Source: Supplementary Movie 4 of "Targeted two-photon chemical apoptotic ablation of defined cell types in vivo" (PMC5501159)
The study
The authors develop a method, 2Phatal, in which a femtosecond-pulsed two-photon laser briefly scans a small region (8 × 8 µm) over one nucleus labelled with the DNA-binding dye Hoechst 33342, bleaching the dye. They use it on chosen single cells in the living mouse brain and in zebrafish, and follow what happens to those cells and their surroundings.

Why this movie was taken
To follow calcium in bleached neurons. Cortical neurons in awake, head-fixed mice express the calcium sensor GCaMP6s (brighter when calcium rises), delivered by AAV or by an SST-cre transgenic line; which one is used here is not stated. Dim signal appears blue and bright signal green. Three panels, left to right: before, 2 h and 6 h after bleaching, apparently the same field. The orange arrow appears to mark the targeted cell; the movie caption does not say so. Two-photon imaging at 1 Hz, 120 s per trial; the printed clock runs 0 to 119 s and appears shared by all panels. Scale bar 10 µm.

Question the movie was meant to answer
Does the calcium signal of a neuron, its level and its fluctuations over time, differ before and after its nucleus is bleached, and how does it compare with neighbouring cells?

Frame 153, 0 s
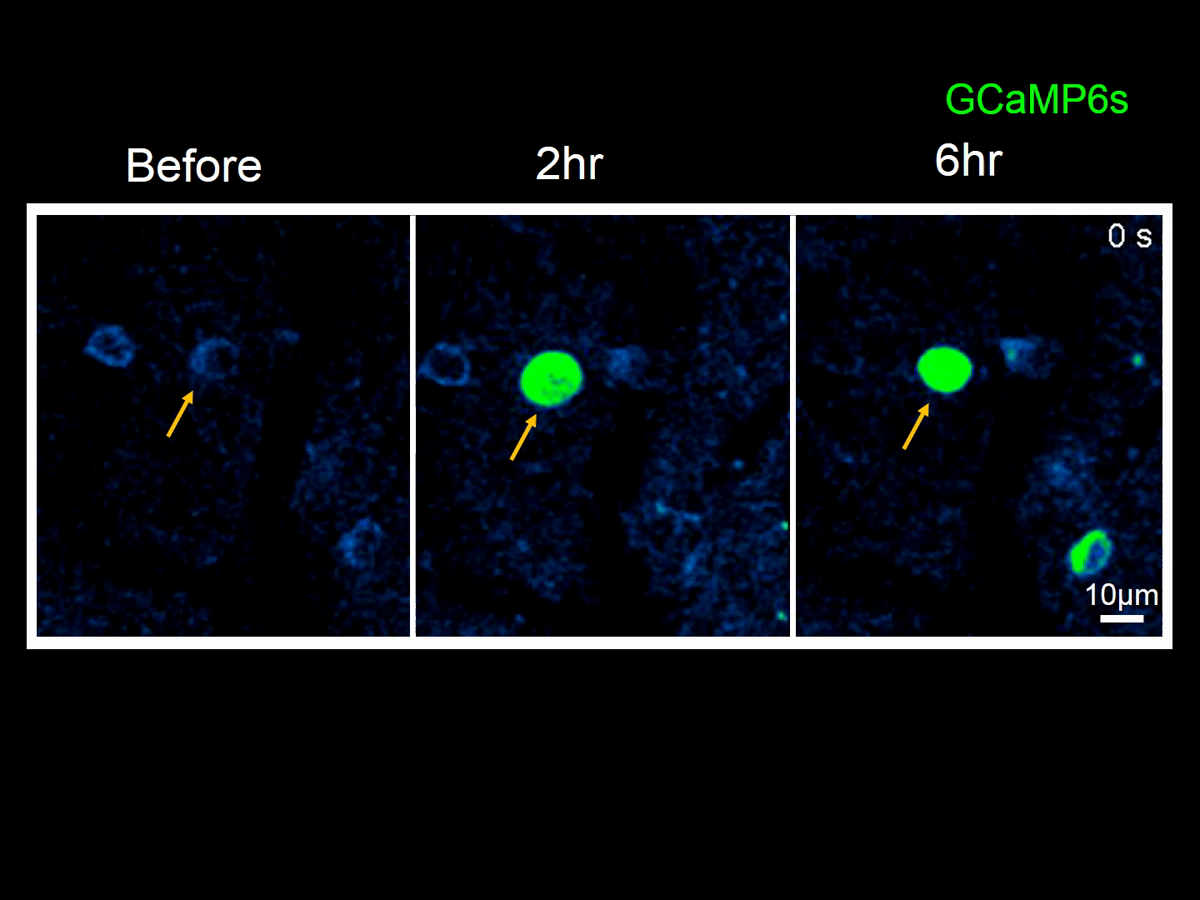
These are cortical neurons in an awake mouse, each reporting its cytosolic calcium through GCaMP6s. A healthy neuron pumps calcium out and into stores, keeping it near 100 nM at rest. Spikes open voltage-gated channels, and GCaMP6s then brightens and fades over a second or so, which 1 Hz imaging can largely catch. The sensor normally stays out of the nucleus, so resting neurons look like dim rings, as the target and two neighbours do before bleaching. The dark strip nearby is probably a blood vessel. The experiment asks whether photochemical damage confined to one nucleus disturbs calcium in that cell alone.

At 2 h the target is already far brighter than its neighbours, and at 6 h it still is. Its signal fills the whole soma, including where the nucleus was dark, so calcium is probably high and the sensor may have entered a leaky nucleus, although display saturation could hide a remaining ring. The soma looks rounder and somewhat larger at 2 h, possibly swollen, and smaller again at 6 h. Nearby neurons stay mostly dim. One at 6 h is bright but keeps its dark nucleus, which suits ordinary firing. One frame cannot separate a transient from a sustained rise; the next two minutes can.

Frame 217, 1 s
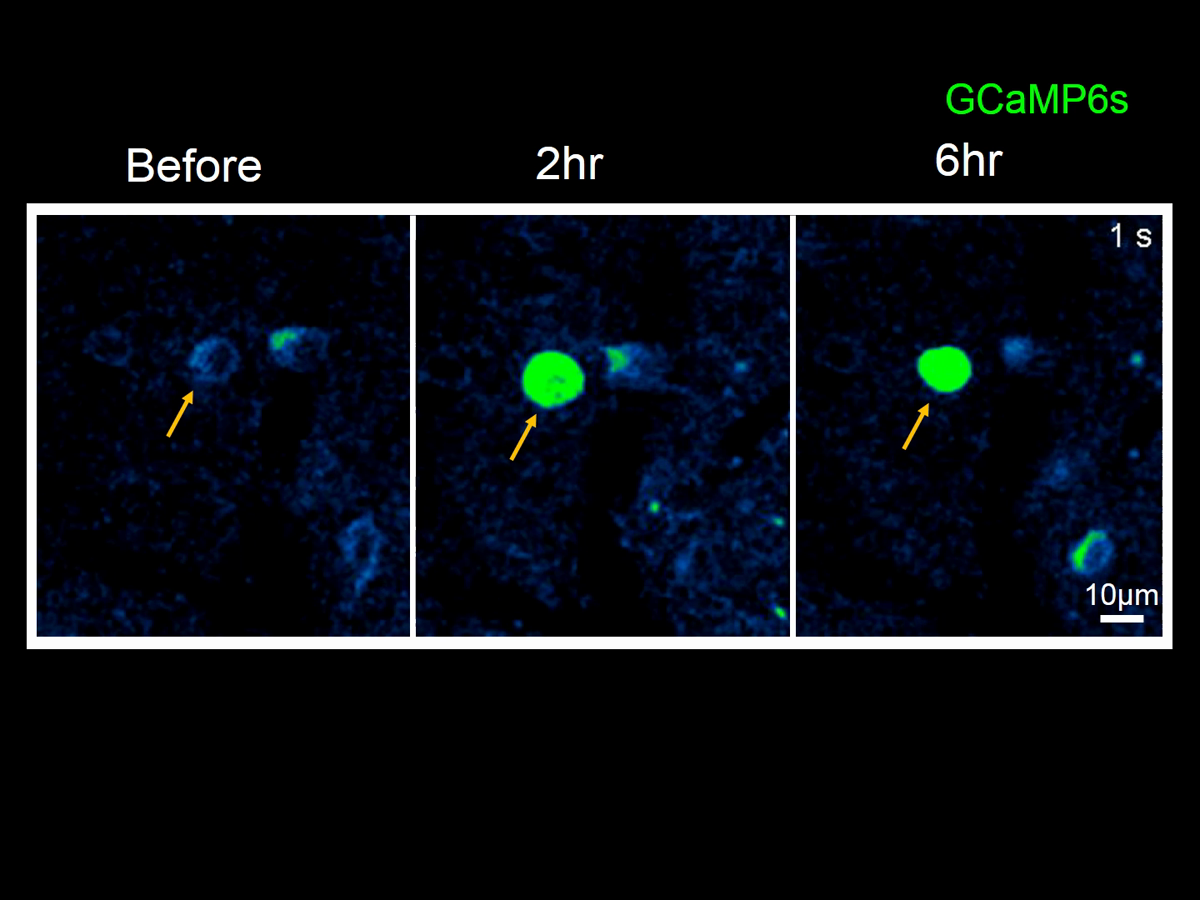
The bleached neuron does not recover within this second: its soma stays filled with saturated GCaMP6s signal at both 2 h and 6 h, while before bleaching it remained a dim ring with a dark nucleus. A sustained calcium load fits, but GCaMP6s takes about a second or more to fade, so a long transient is not yet excluded.

The neighbours change more, though probably not all through firing. Before bleaching and at 2 h, the neuron on one side of the target fades while the one by the presumed vessel becomes clearer, with a bright cap. Matching changes in separate recordings suggest a slightly different optical plane, as brain movement in an awake mouse could cause. The cap lies on the same side as a bright spot seen earlier at 6 h, so it may be a fixed feature, such as thicker cytoplasm or autofluorescence. The bright 6 h neighbour loses some signal, consistent with calcium clearance after firing or with the same plane shift.

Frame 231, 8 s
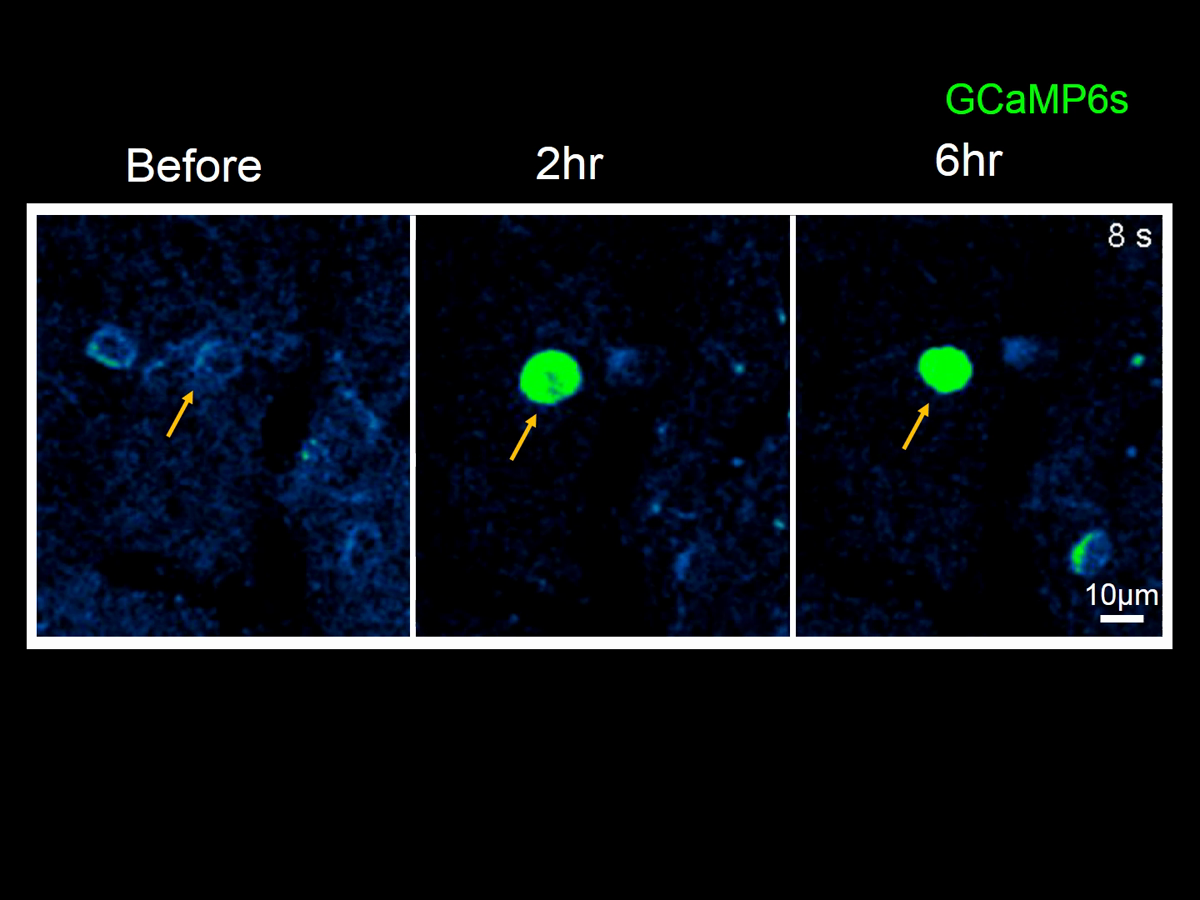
The bleached neuron is holding its calcium high rather than firing and recovering: at 2 h and 6 h its soma stays saturated in every second of this interval. An isolated GCaMP6s transient should have largely faded by now, so sustained loading is more likely, with entry or store release probably outpacing the pumps. Repeated bursts remain possible, since saturation would hide fluctuations. A few dimmer patches inside the 2 h soma show that its sensor signal is not quite uniform. Before bleaching, the same neuron remains a dim ring.

The bright 6 h neighbour behaves differently. Its cytoplasm brightens to a peak at 5–6 s and falls by about half by 8 s, while its nucleus stays dark, as expected for firing followed by calcium clearance. The vessel-side cell and the one between them peak with it at 6 s while the neuropil hardly changes, so shared firing is at least as likely as a plane shift there. Before bleaching, one neuron brightens as the vessel-side cell fades, the neuropil brightens and the vessel outline changes, suggesting that plane drift contributes.

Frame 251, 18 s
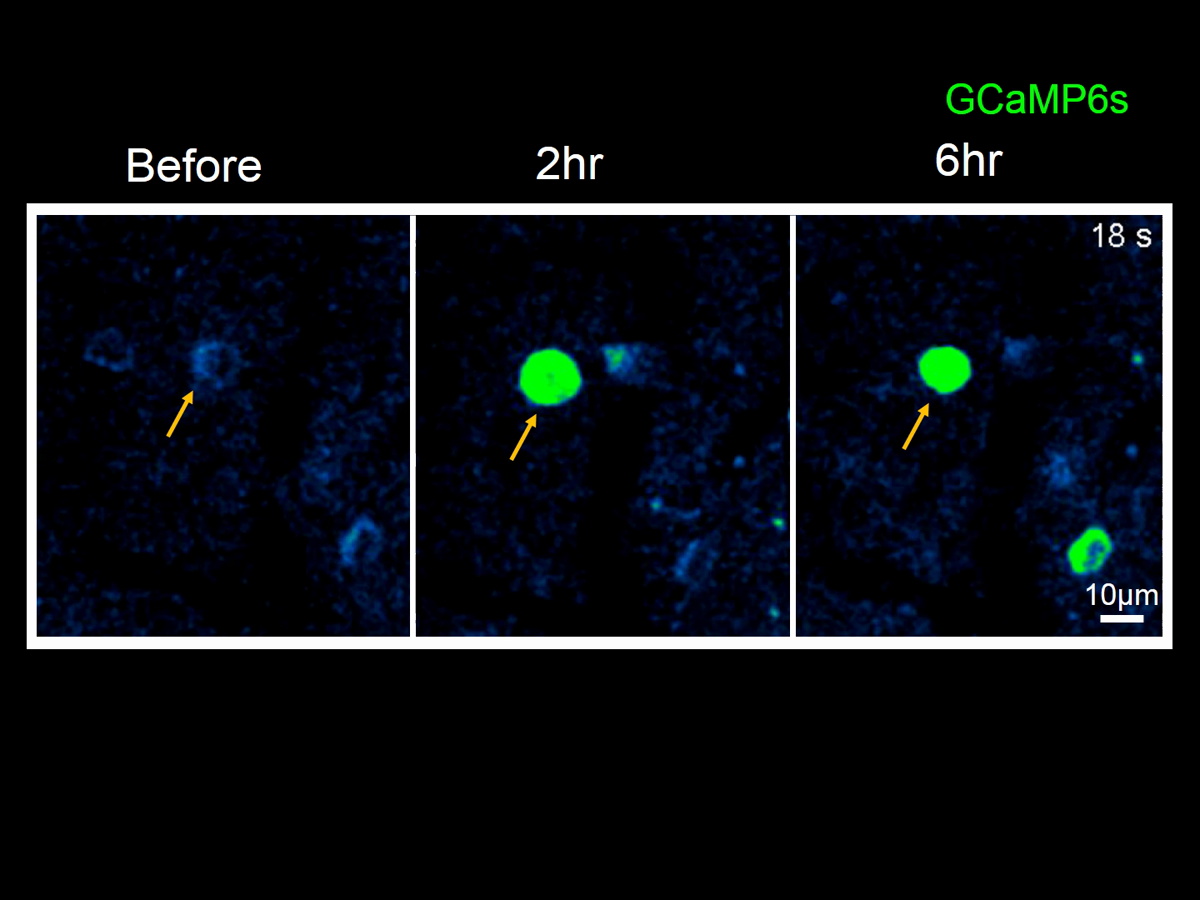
Before bleaching, the target neuron now shows that it can raise calcium and clear it again. Its GCaMP6s ring brightens at about 11–12 s, mostly on one side and at what may be the base of a process, then dims by 16–18 s while its nucleus stays dark. This fits a short burst of spikes followed by extrusion and uptake into stores. One neighbour peaks earlier, near 9 s, and another near 12 s. This staggering favours separate firing over a single plane shift, though movement may still contribute.

After bleaching, the same neuron shows no such cycle. Its soma stays saturated throughout at both 2 h and 6 h, strengthening the case for lost calcium control, probably entry or release that the pumps cannot match.

Its neighbours still fluctuate: the one beside it brightens by 18 s at 2 h, and at 6 h one brightens to 16 s and fades, while the bright cell rises again around its dark nucleus. The overload therefore appears confined to the target.

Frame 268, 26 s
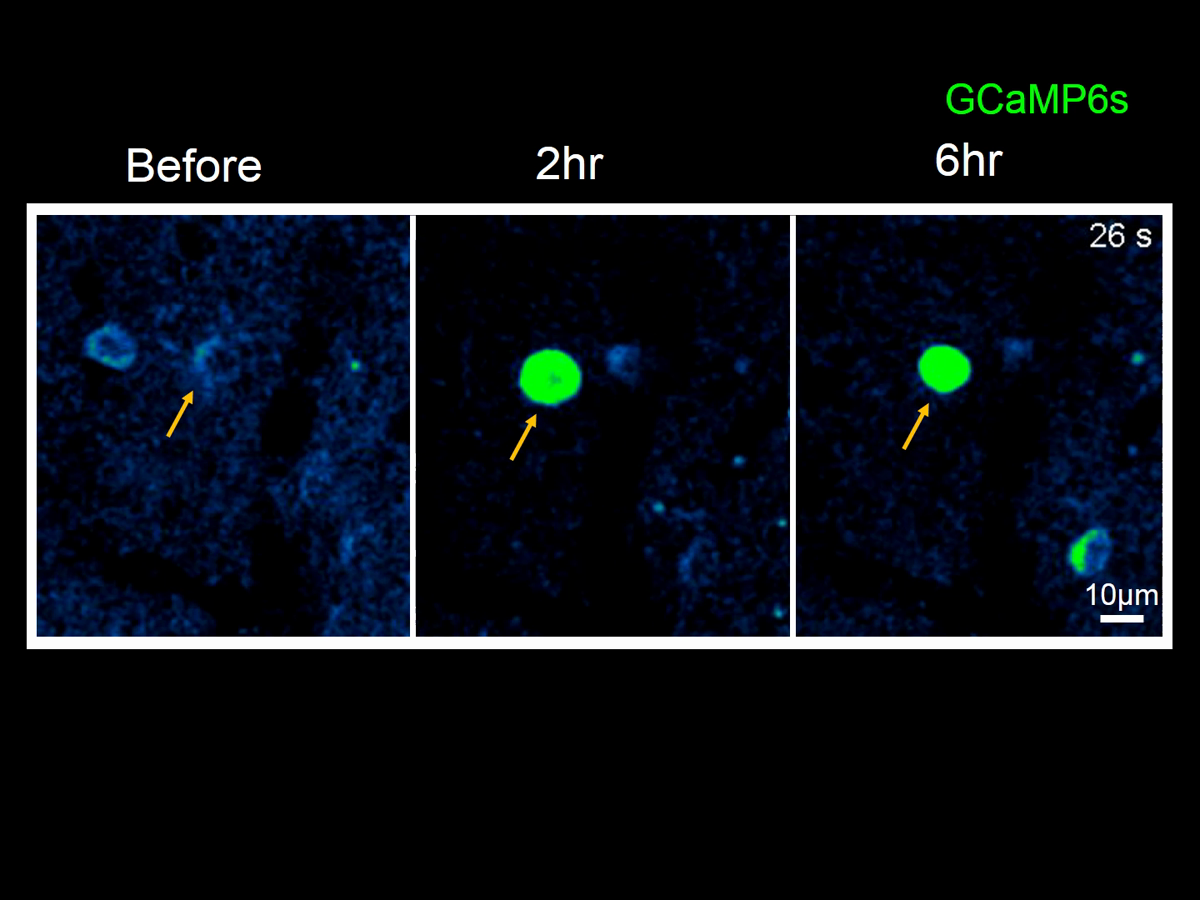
The neighbouring neurons keep loading and clearing calcium within seconds, while the bleached neuron stays saturated at 2 h and 6 h. The bright 6 h neighbour is the useful comparison. By 22–23 s its GCaMP6s signal fills nearly the whole soma, hiding the nucleus, yet by 25–26 s the nucleus is visible again and bright cytoplasm remains mainly on one side. So a filled soma is weaker evidence for a leaky nucleus than I first suggested, as strong signal or a plane shift can hide the nucleus. What sets the target apart is that it never recovers.

At 2 h, the cell beside the target dims after 19 s, nearly vanishes by 22–23 s and faintly returns, perhaps calcium clearance plus movement.

Before bleaching, one neuron peaks near 20 s and settles by 22 s, and another rises from 23 s. Surrounding neuropil then brightens around the target, which stays a dim ring. This could be shared axonal and dendritic activity, but the sharper vessel outline and new bright spot suggest a plane shift contributes.

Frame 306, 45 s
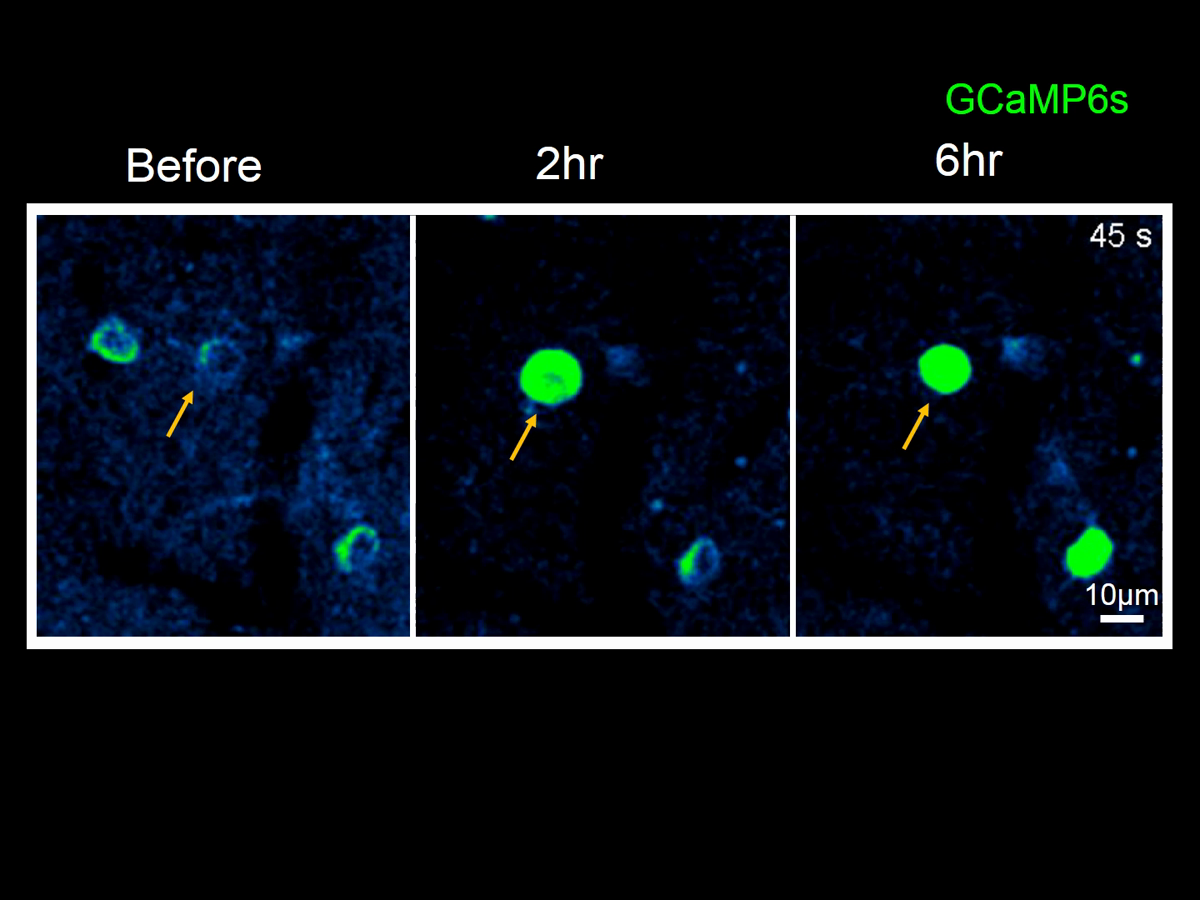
The neuron across the vessel now gives the clearest control, because what is apparently the same cell loads and clears calcium in all three recordings. Before bleaching, its GCaMP6s ring is faint to 38 s, flares at 39 s, is raised again at 42 s, settles by 43–44 s and flares once more at 45 s. At 2 h it rises at 43 s, peaks at 44 s and has lost about half that rise by 45 s. At 6 h it fills by 32–36 s, partly clears at 39 s to reveal its nucleus, then fills again by 42 s, as repeated bursts with incomplete extrusion would do. So its 6 h activity probably reflects its own firing, perhaps stronger, rather than spreading damage. Another 6 h neighbour flares at 32–33 s and is dim by 35 s.

Before bleaching, the far-side neuron peaks at 34 and 37 s and is dim by 39 s, when the vessel-side cap lights up; the neuropil dims with it, so a plane shift may add. At 6 h that cap peaks at 33 and 42 s while the neuropil stays faint and the target barely changes, which favours calcium over autofluorescence.

The bleached neuron remains saturated at both times. Only small dim patches shift inside it at 2 h, so sustained overload still fits best.

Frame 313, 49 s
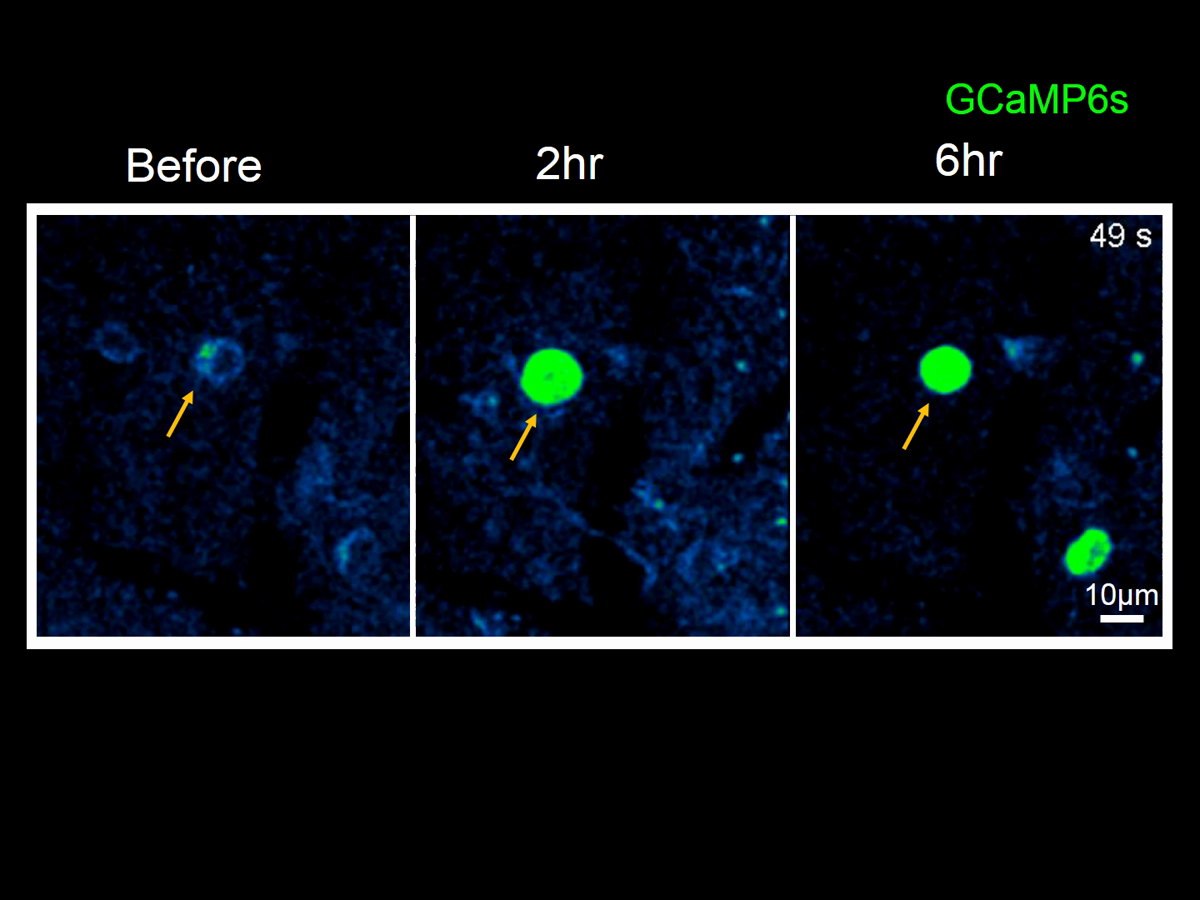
Before bleaching, the target neuron goes through another calcium cycle: its GCaMP6s ring brightens on one side at 46 s, fades by 48 s, and keeps only a small bright patch at 49 s. The two bright neurons around it dim by 47 s. Clearance after firing fits this speed, but the neuropil dims with them, so movement may contribute.

At 2 h, the neuron across the vessel loses its signal from 46 s and can no longer be recognised at 49 s, when neuropil, puncta and a thin process, probably an axon or dendrite, appear. Network activity could brighten neurites, but the lost soma and altered vessel outline favour a plane shift. The bleached soma stays saturated through this, so its overload is not an effect of focus.

At 6 h it is also unchanged, while one neighbour flares at 47 s and fades within a second, the vessel-side cell's cap peaks at 48 s, and the filled neighbour begins to show dimmer patches at 49 s, suggesting partial clearance.

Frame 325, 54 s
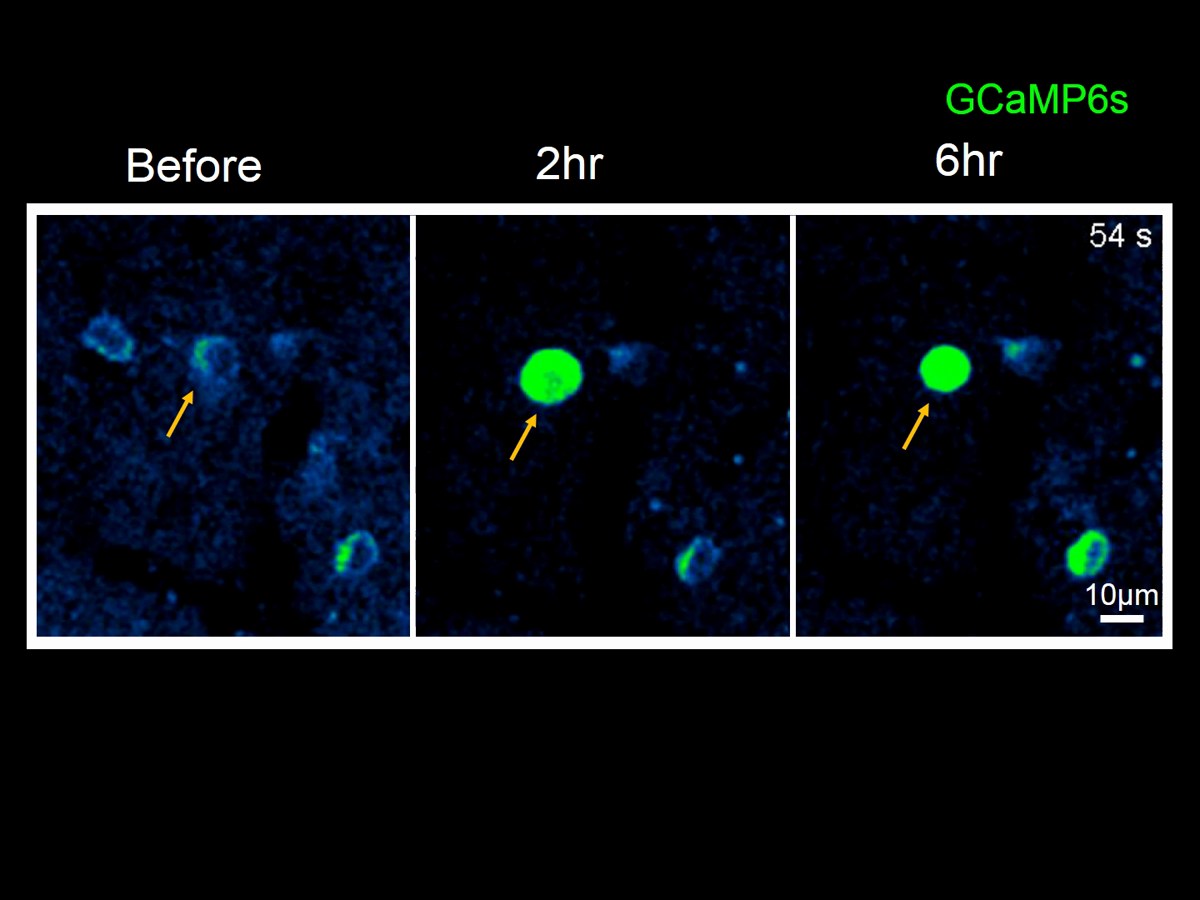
The neuron across the vessel, the best untargeted control, still handles calcium after its neighbour is bleached. At 2 h it returns as a faint ring at 50–51 s while the neurites and thin process vanish, supporting the earlier plane shift. Its GCaMP6s signal then climbs over 53–54 s as the neuropil stays dim, so this later rise is probably firing. Before bleaching it brightens to about 52 s and stays high. At 6 h it partly clears, exposing its dark nucleus by 50 s. In all three recordings the same side of its soma is brightest, probably thicker cytoplasm beside an off-centre nucleus, which also supports its being one cell.

The vessel-side cell peaks briefly at 52 s before bleaching and 53 s at 2 h, and at 6 h it dips at 51 s and recovers.

The target keeps a weak one-sided signal before bleaching. Afterward it stays saturated at both times through the focus change, with only small dim patches shifting at 2 h, so overload without visible recovery still fits best.

